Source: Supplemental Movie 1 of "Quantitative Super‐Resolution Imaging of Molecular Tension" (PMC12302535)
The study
The authors develop a live-cell imaging method for forces on integrins. Cells sit on a surface coated with DNA hairpin probes carrying an RGD peptide that integrins bind. A pull above about 9 pN opens a hairpin, and a fluorogenic DNA imager (Cy3B) can then bind and light up.

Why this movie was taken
It is cited with Movie 2 where the authors check whether cells form adhesions on this surface and relate tension signal to focal adhesion proteins and the cytoskeleton. The cells are probably CHO-K1, the line shown in the accompanying figure, where GFP-Paxillin marks adhesions. The caption gives only the movie number, so the cell line and label are unsure. There is one panel in a false-colour scale (black-purple-orange-yellow, presumably low to high intensity); it is unsure whether it shows Paxillin, actin or the tension signal. No drug treatment is mentioned. There are 150 frames, 226 by 226 pixels; frame interval and scale are not given.

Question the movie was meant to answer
How is the labelled signal distributed in the cell, and does its position or intensity change over time?

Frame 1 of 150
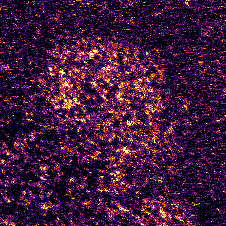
A cell gripping this surface does so through integrins, which bind RGD on the DNA hairpins outside and connect through talin and paxillin to actin inside. Myosin contraction and actin flow pull on that chain. Where a single integrin carries more than about 9 pN, its hairpin opens and exposes a site for the Cy3B imager. The label here is probably those opened probes. A faint, even signal lies on the surface outside the cell, and the gaps under the cell body are darker than it, which suits an imager in the medium better than a paxillin or actin tag made by the cell. The companion movie of the same field (Supplemental Movie 2), probably paxillin, shows instead a bright cell body with thin lobes around it.

At the start, the cell appears to pull mainly under a broad, rounded lobe at its periphery. The densest cluster sits on the lobe's outer flank, well inside the cell edge seen in the companion movie. The dim area beside the lobe is cell body, where integrins appear to pull little. A second lobe on the other side is still faint. The short oblique streaks near the field edge lie in another process of the same cell, beyond a cleft. Signal is close to noise, so single specks cannot be taken as adhesions.

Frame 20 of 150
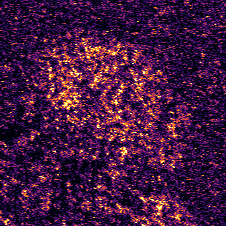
The cell begins to pull under its second lobe, the one beyond the rounded lobe along the free edge. Label there rises by nearly half over this interval and its outer limit moves outward by about 4% of the field width, so what began as faint signal is now a distinct cluster. In the companion movie this lobe is already spread at frame 1. If the label is opened probes, integrins are therefore probably becoming loaded in a protrusion that had already formed.

The first lobe keeps its grip: the dense cluster on its outer flank and the patches along its margin persist while finer specks reshuffle, as expected of lasting contacts whose imagers bind and leave. Its label also creeps slightly outward on that flank. In the process near the field edge the clusters persist as a group but shift a little toward the cell body, which could be adhesions sliding with the actin they hold.

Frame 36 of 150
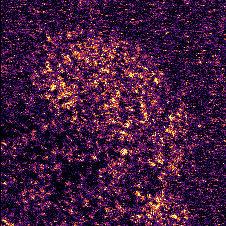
The cell extends its pulling zone at both ends. On the first lobe's outer flank, label moves outward by about 3% of the field width, and on the second lobe it moves out by about 2% while its clusters, seen earlier, hold and brighten slightly. The long free edge between them stays put. If the label is opened probes, integrins are probably taking load on ground covered by recent protrusion, because the companion movie shows thin, spread cell beyond the labelled zone at both ends.

The older contacts have not yet been given up: the dense flank cluster keeps its intensity, and the compact spot between the lobes, beside the cell body, reaches its brightest level of the movie so far. The upper margin looks more diffuse at the end, but the grain becomes finer over the same frames, so that alone does not show remodelling. Clusters in the process near the field edge continue to shift toward the cell body.

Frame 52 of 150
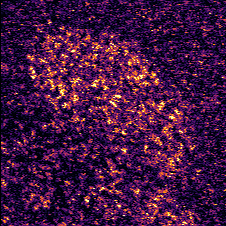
The cell shifts its pull outward on the first lobe. Label on the newly occupied outer flank rises by about a third, and a small cluster becomes clear at its very edge, while the original flank cluster behind it loses about a seventh of its intensity. If the label is opened probes, integrin load is probably moving from older contacts to newer ones nearer the cell edge; paxillin leaving one set and joining another would look similar.

Along the free edge, a group of patches recurs through the interval and is bright and distinct by its end, so that side is held under steady pull. Label also starts to thin on the inner side of the lobes, next to the cell body, and the interior streak there fades early. The outer limits still advance slightly at both ends. The grain coarsens and stretches sideways, which merges specks into patches but would not raise one flank while lowering the ground behind it.

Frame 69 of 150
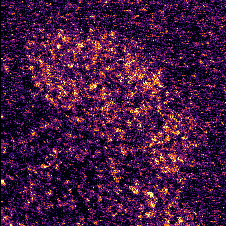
The cell strengthens its hold along the free edge and in the second lobe. The band of clusters facing open surface reaches about its highest level of the movie, the second lobe brightens a little more, and its outer limit advances by about 2% of the field width. The first lobe's outer flank, which had been gaining, now holds level. If the label is opened probes, actomyosin pull is now spread along a continuous peripheral zone, with less of it on the inner side, where label keeps thinning.

The cleft between the second lobe and the process near the field edge begins to fill with label. The process itself stays at nearly constant intensity, with a compact cluster that moves slowly toward the cell body; that direction is the one expected if adhesions are drawn inward by actin flow.

Individual patches are much shorter-lived: a bright interior pair is gone within a few frames. This could be imager turnover at lasting sites, but the finer grain by the end also breaks up patches.

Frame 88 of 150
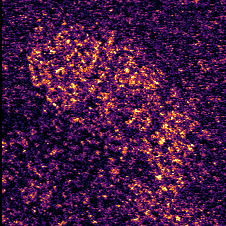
The cell joins its second lobe to the process beside it. Label in the cleft between them rises by about a quarter, so the lobes and the process now form one long band. The companion movie shows the membrane cleft closing by the end of this interval, with both sides belonging to the same cell; integrins under the newly joined sheet are probably taking load as it spreads.

The first lobe now has a curved rim of clusters on its outer flank, near where the edge had advanced. Peripheral adhesions pulling along that margin could produce it, although coarser grain adds to its sharpness. The cell meanwhile lets go on the inner side: label there keeps falling, and the compact spot beside the cell body, bright earlier, fades. The pulling zone therefore runs as a bordered lobe and band around a dim cell body. Clusters in the process still shift toward the body, while specks within the first lobe mostly reshuffle in place.

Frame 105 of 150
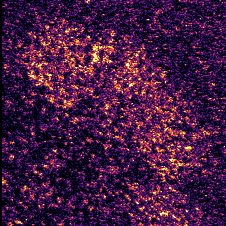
The cell concentrates its pull at one site inside the first lobe. A compact cluster brightens quickly about five frames before the end, on a spot that carried only a thin curved streak at the start. If the label is opened probes, more integrins there have come above threshold together; it has lasted only briefly so far and could still be a fluctuation.

The band along the free edge now runs evenly from the first lobe to the second, whose compact spots give way to diffuse label. In the former cleft, label slips back a little after its earlier rise but stays well above its starting level, so the contact gained there is kept. On the inner side the old compact spot beside the cell body drops close to background early in the interval and does not return, which makes it the clearest lost contact. The first lobe's curved outer rim holds for most of the interval and then looks broken as the grain becomes finer, so adhesion loss is not established there.

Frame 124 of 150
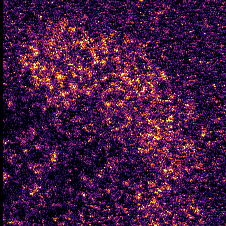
The cell keeps the focus it gathered inside the first lobe: that compact cluster holds its position for about fifteen frames, then dims by the end. It therefore outlasted the earlier interior flicker and is probably a genuine local concentration. If the label is opened probes, integrin load there probably rose and then eased.

A second site takes over nearby, just inside the free edge between the lobes. A small point there brightens about halfway through and remains bright for the rest of the interval, apart from frame-to-frame flicker, so it too looks like a sustained contact.

The first lobe's outer margin advances again, by about 2% of the field width, and its curved rim of clusters is present for most of the interval, so its earlier break-up was not lasting adhesion loss. The second lobe dims slightly as its outer limit creeps forward, as if a similar pull were spread over more ground. The label pattern there shifts slightly toward the cell body, and the inner side stays dim.

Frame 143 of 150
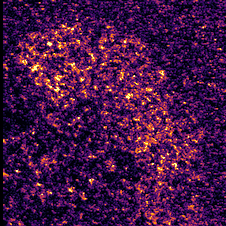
The cell concentrates its pull at the outer margin of the first lobe. Clusters there stay bright throughout, and the strongest one gains about a tenth, at a site the label had not reached when the movie began. The cell edge has nearly stopped advancing there, so contacts may be loading further once protrusion slows. If the label were paxillin, the same change would mean adhesions growing at the edge.

The free edge between the lobes loosens modestly, and the focus noted earlier inside the first lobe does not regain prominence. The second lobe recovers slightly after its dip. Its patches brighten together late in the interval, then partly fade within a few frames, too briefly to show adhesion growth, while label on its inner side rises more steadily.

Under the dim cell body, a few small isolated spots recur at fixed positions. They do not drift as clusters in the lobes do, so they may be lasting contacts beneath the body or defects in the probe surface.

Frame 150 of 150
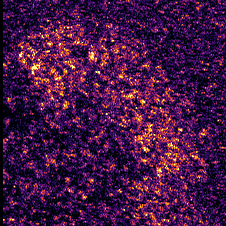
The cell ends the movie pulling along a long peripheral zone, from the first lobe's outer margin through the free edge to the second lobe. The bright cluster at the outer margin persists, and label on the inner side of the second lobe gathers into a more compact patch through the last frames. The focus inside the first lobe also brightens again at its old position, after its earlier dimming. Integrins pulling again at an existing site could explain this, although a few frames do not show adhesion growth. The original flank cluster, now well behind the margin, is at its dimmest.

Over the whole movie, the cell did not simply hold its ground. Label advanced outward at both ends, filled the cleft between the second lobe and the neighbouring process, and thinned beside the cell body, while the long free edge stayed nearly fixed. If the label is opened probes, as seems likely, the cell has moved its integrin load outward with its spreading edge and released much of it behind.

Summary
Integrins bind RGD on the hairpins and connect through talin and paxillin to actin. Myosin and actin flow pull on this chain, and loads above about 9 pN open hairpins for Cy3B. The label here is probably opened probes. Signal also lies faintly on the surface outside the cell, is darker between spots under the cell body, and is strong only at the periphery. The companion movie of the same field (Supplemental Movie 2), probably paxillin, shows the opposite: a bright body and thin lobes.

At frame 1 the cell pulls mainly under one rounded lobe. Label then rises under a second lobe (frames 1 to 69) and advances on the first lobe's outer flank, fastest before frame 52, by about an eighth of the field width in all. The second lobe's outer limit moves out by a similar amount, while the free edge between the lobes stays nearly fixed. The movie has been registered and the ends moved in opposing directions, so stage drift cannot explain this. The cleft between the second lobe and the neighbouring process fills between about 50 and 90. Label thins beside the cell body, leaving a lobe and band around a dim centre.

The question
Largely answered for distribution. Label is patchy and peripheral, strongest some way inside the cell edge and near background under the body. Its position changes: it moves outward at both ends and joins across the cleft, while the compact spot beside the body, brightest near frame 35, is nearly gone by 95. Its intensity changes too: the original flank cluster loses about a third of its signal after frame 36, while the ground outside it more than doubles between frames 1 and 105. Single specks mostly flicker, and the coarsening and sharpening of the grain is probably left by the registration. Clusters in the process shift slowly toward the cell body, and those in the lobes less so. Without a confirmed label, scale or frame interval, neither force values nor true speeds can be given. Peripheral pulling fits other work, in which most hairpin opening occurred near the cell edge (PMC11345772).

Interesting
1. The pulling zone catches up with the cell edge. In the companion movie the edge lies about a tenth of the field width beyond the label at both ends at first, and only about 3% beyond it at the end. Protrusion probably comes first and integrin load follows. In other spreading cells, nascent adhesions form in the lamellipodium and the lamellum then advances to them (PMC2535565). Confidence is fairly high for the shape change, moderate for the cause. Rac or Arp2/3 inhibition would test whether protrusion drives it.

2. A cluster near the upper margin at frame 1 fades after about 30, brightens abruptly near 101, dims by about 125 and brightens again in the last frames, always at the same place, now deeper inside the lobe. At the start it coincides with a bright spot in the companion movie. One adhesion site may be loaded repeatedly while the edge passes it, or new contacts may happen to form there. Confidence is low to moderate. Two-colour tracking at a known interval, plus FRAP, would separate these.

3. Label thins on the inner side as it gains outside (36 to 105). Contacts there may be released, or may remain but carry less load; fine patches in the two movies coincide better than chance in the lobes, although some signal crossing between channels cannot be excluded. Confidence is high for the thinning, low for the cause. Myosin inhibition with both channels recorded would separate adhesion loss from falling force.

